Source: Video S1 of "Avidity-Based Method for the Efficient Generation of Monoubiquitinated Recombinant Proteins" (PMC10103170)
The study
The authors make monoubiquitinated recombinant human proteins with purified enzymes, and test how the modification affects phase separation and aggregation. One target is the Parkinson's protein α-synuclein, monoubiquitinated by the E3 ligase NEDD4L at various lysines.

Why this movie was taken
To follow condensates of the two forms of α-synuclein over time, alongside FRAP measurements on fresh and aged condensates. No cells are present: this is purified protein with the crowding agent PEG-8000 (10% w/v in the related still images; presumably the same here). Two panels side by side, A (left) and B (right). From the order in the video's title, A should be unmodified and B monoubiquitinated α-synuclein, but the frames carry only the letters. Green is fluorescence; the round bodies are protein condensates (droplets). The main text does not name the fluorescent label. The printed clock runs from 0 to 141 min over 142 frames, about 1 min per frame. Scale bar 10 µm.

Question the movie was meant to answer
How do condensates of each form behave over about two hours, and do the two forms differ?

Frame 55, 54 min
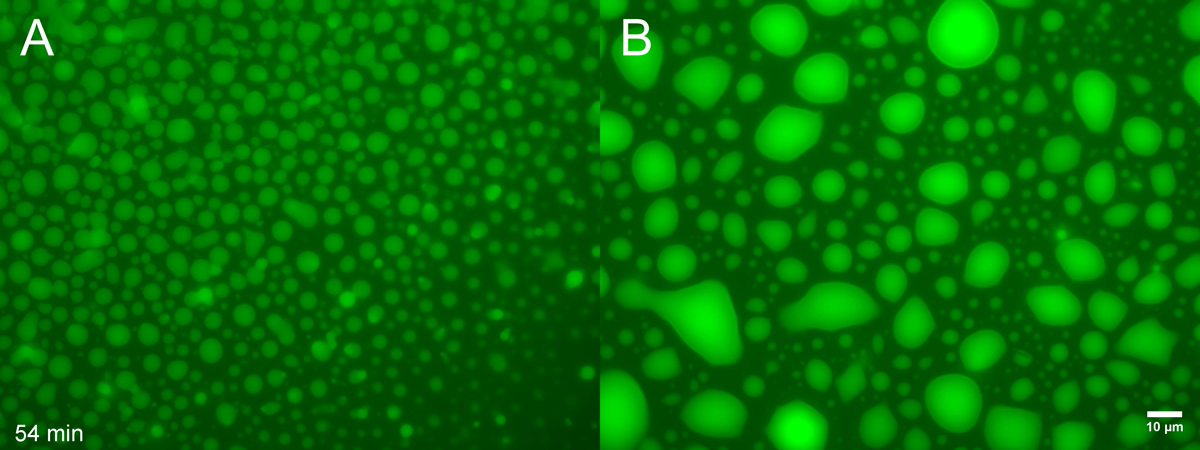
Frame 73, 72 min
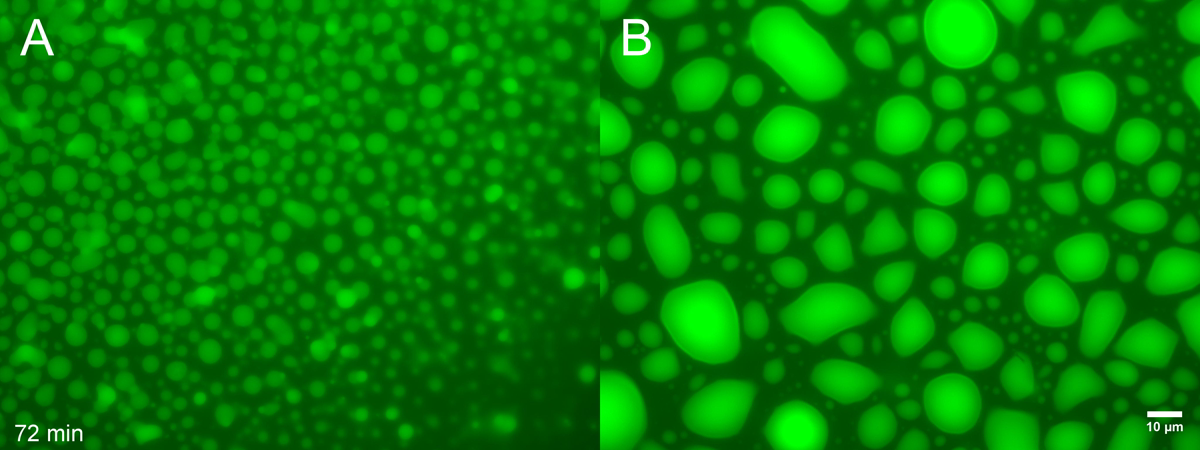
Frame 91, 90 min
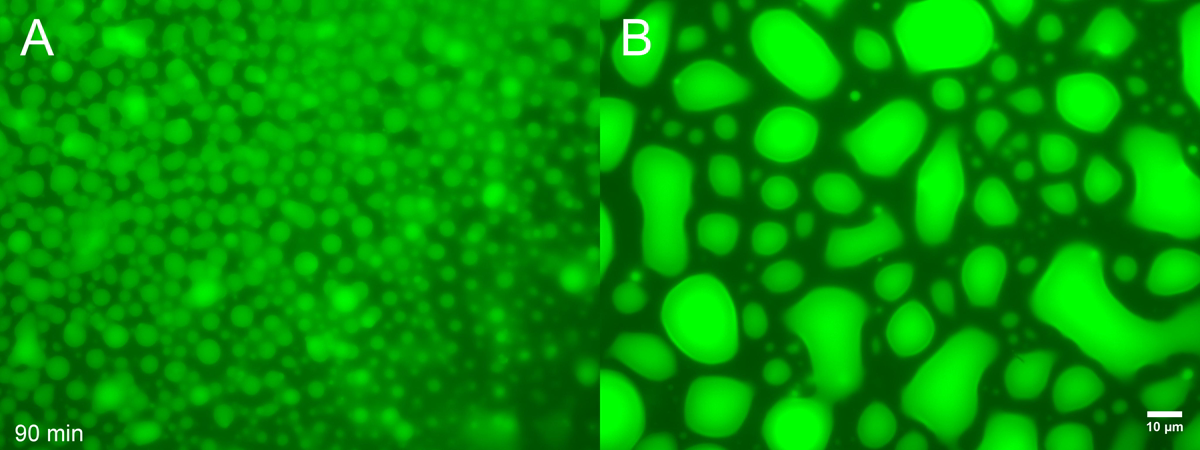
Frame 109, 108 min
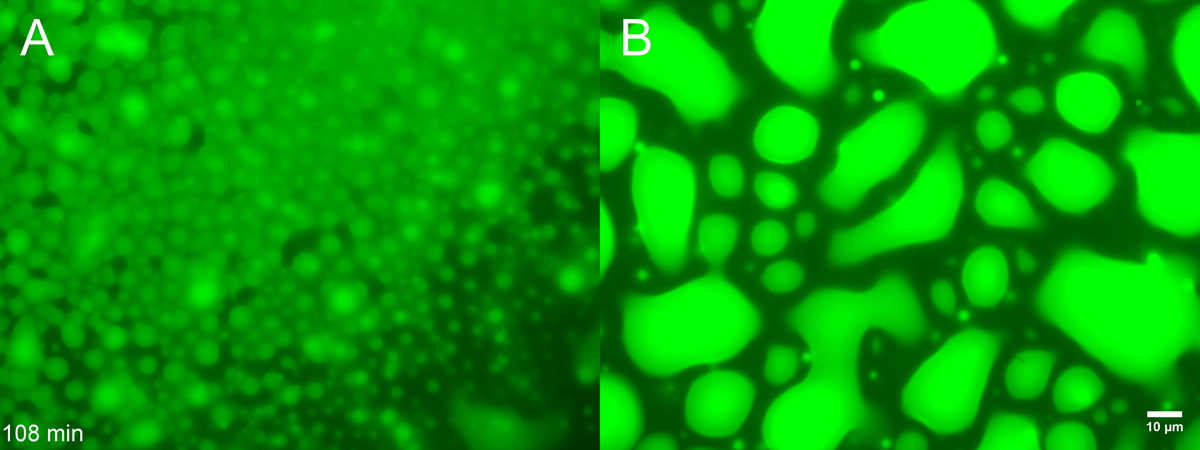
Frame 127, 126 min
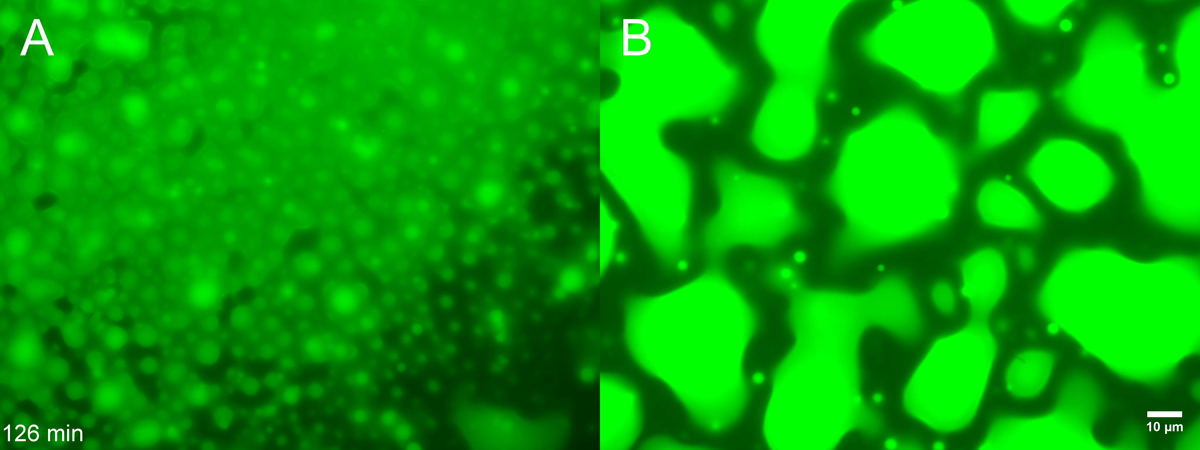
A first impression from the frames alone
Relaxation runs against the usual size rule: a body about 37 µm long compacts within minutes while an 11 µm one and thin branched bodies stay angular. Seen: the two long bodies become one broad body between 117 and 120 min, whereas a pair about 11 by 8 µm is hardly rounder after 15 min and the dim branched body keeps its arms for more than 45 min. Established: for free viscous drops, relaxation time scales with size, so small bodies should round first. Inference: contact-line pinning dominates where bodies are thin, and brightness (a thickness proxy) may predict speed better than age or diameter. Bodies hardened to different degrees are the alternative.

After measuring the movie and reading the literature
Merged protein droplets often stall before becoming round
When droplets of the (presumably) ubiquitin-tagged Parkinson's protein merge, most that could be followed for 15 minutes had nearly stopped changing shape while still out of round, which is probably liquid sticking to the glass; there is no sign that bigger droplets round up faster than small ones.

The first reader compared two long droplets that became one compact body within minutes with a small pair and a branched body that stayed out of round, and concluded that relaxation runs against the size rule. The three examples are in the pixels; the rule drawn from them is not.

The long pair misleads. The two bodies lay side by side, so their combined outline was already nearly as wide as long (aspect ratio 1.10) before they touched; merging filled the gap. While separate, the lower one fell only from 2.73 to 2.43 in 20 minutes. 

Of 169 mergers, 54 began elongated and could be followed for five minutes. Larger bodies lost less of their elongation (Spearman -0.42, p=0.0015). This speaks against a reversed rule, but I do not claim the ordinary one: the trend comes from large bodies after frame 70 and is not significant below 500 µm2. 

What remains is stalling. Early round droplets read 1.03 by the same measure. Of 32 mergers followed for 15 minutes, 1 became round, 23 were out of round and had almost stopped changing, and 8 were still relaxing. At 10 minutes 18 of 42 had stalled and 23 were still moving. Fits prefer a plateau above round in 26 of 43 cases. Edges do retreat, a median 59% of the way to a circle by five minutes, so they are not fully fixed. 

The cause is untested. Partial wetting with a sticky contact line is the best explanation (inference, about 65%). Against general hardening, the stalled long bodies flowed together once they touched, and the paper's FRAP shows aged condensates of this form still exchanging protein. But the stalled bodies themselves were not bleached, age and size cannot be separated, and slow relaxation is not excluded. The surface in the time-lapse is not stated; passivated glass is described for DIC and FRAP, so the proposed PEG-silane test may already be the condition filmed.

The idea that brightness predicts speed is weak. Raw brightness does not. Brightness of the parents before merging, at fixed size, gives +0.29 (p=0.03), and +0.21 (p=0.17) from frame 40 on; late brightness is capped by saturation.

The paper reports frequent coalescence and growth but, in what I read, not these shapes. Pinning during fusion of settled droplets is already in print, as are thin, non-round wetted alpha-synuclein condensates. What is left is a count from one field of one sample, useful as a caution against reading fluidity from roundness here.

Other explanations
1. Selected examples with different merger geometry, as the source of the apparent reversal: about 90%. Shown for the headline event (union AR already 1.10); none of the three time windows shows a reversed trend. 
2. Local hardening or a gel skin as cause of the stall: about 20%. For: late bodies relax least, and age cannot be separated from size. Against: stalled long bodies fused at once; published FRAP stays high, though not on these bodies. 
3. Slow viscous relaxation only, no pinning: about 15%. For: 8 of 32 still moving at 15 min; the largest lose least. Against: plateaus in 26 of 43 fits, and no rise of fitted time constant with area (27 fits). 
4. Focus or threshold artefact: about 5%. Edge sharpness does not predict relaxation (partial 0.17, p=0.21); the round control reads AR 1.03, though in early frames only. 
5. Crowding and added material: contributes for the branched body, which joined others about frames 90-95. Not tested for the rest.

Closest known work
Nearest: PMC10586374 (opened): states that droplet pinning causes underestimates of surface tension from fusion of two sessile droplets on a slide. Same: pinning disturbs fusion on glass. Differs: other droplets; what is left is the count of stalled mergers in this protein. 
PMC12661020 (opened): unmodified and N-terminally truncated alpha-synuclein condensates with PEG and polylysine wet glass; truncated ones are less spherical and lower in contrast, read as thinner. Same: alpha-synuclein, wetting, thin non-round bodies. Differs: no ubiquitin; no merger-shape kinetics in the passages read. 
PMC8514506 (opened): fusion time proportional to radius, 0.8-8 µm. Same: the size rule invoked. Differs: other proteins, full fusion in milliseconds to seconds. 
PMC11919390 (abstract only): condensate contact angles on substrates.

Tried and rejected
Reversed size rule: no support in 54 mergers or in any of three time windows. A general ordinary size rule: also not established, since it is not significant below 250 or 500 µm2 or before frame 71 once time and initial AR are allowed for. Raw brightness as predictor: no. Brightness at fixed size in all standing bodies (partial -0.39 to -0.47 with AR, frames 55-91; -0.24 and -0.34, not significant, at 111 and 136): set aside, because an elongated cap of the same footprint is expected to be lower whatever the cause. Post-merger brightness: circular, replaced by parents' brightness. Focus: no effect. 'All mergers stall': rejected, 23 of 32 at 15 min and 18 of 42 at 10 min. Positive control: the tracking does find near-complete relaxation (merger at frame 44, AR 1.70 to about 1.1). Four mergers at frames 10-26 show no loss of AR in 5 min (-0.13 to 0.01); some tracks begin at a blur contact before real fusion, and onset-aligned values give the same size trend (x5 -0.49, n=48).

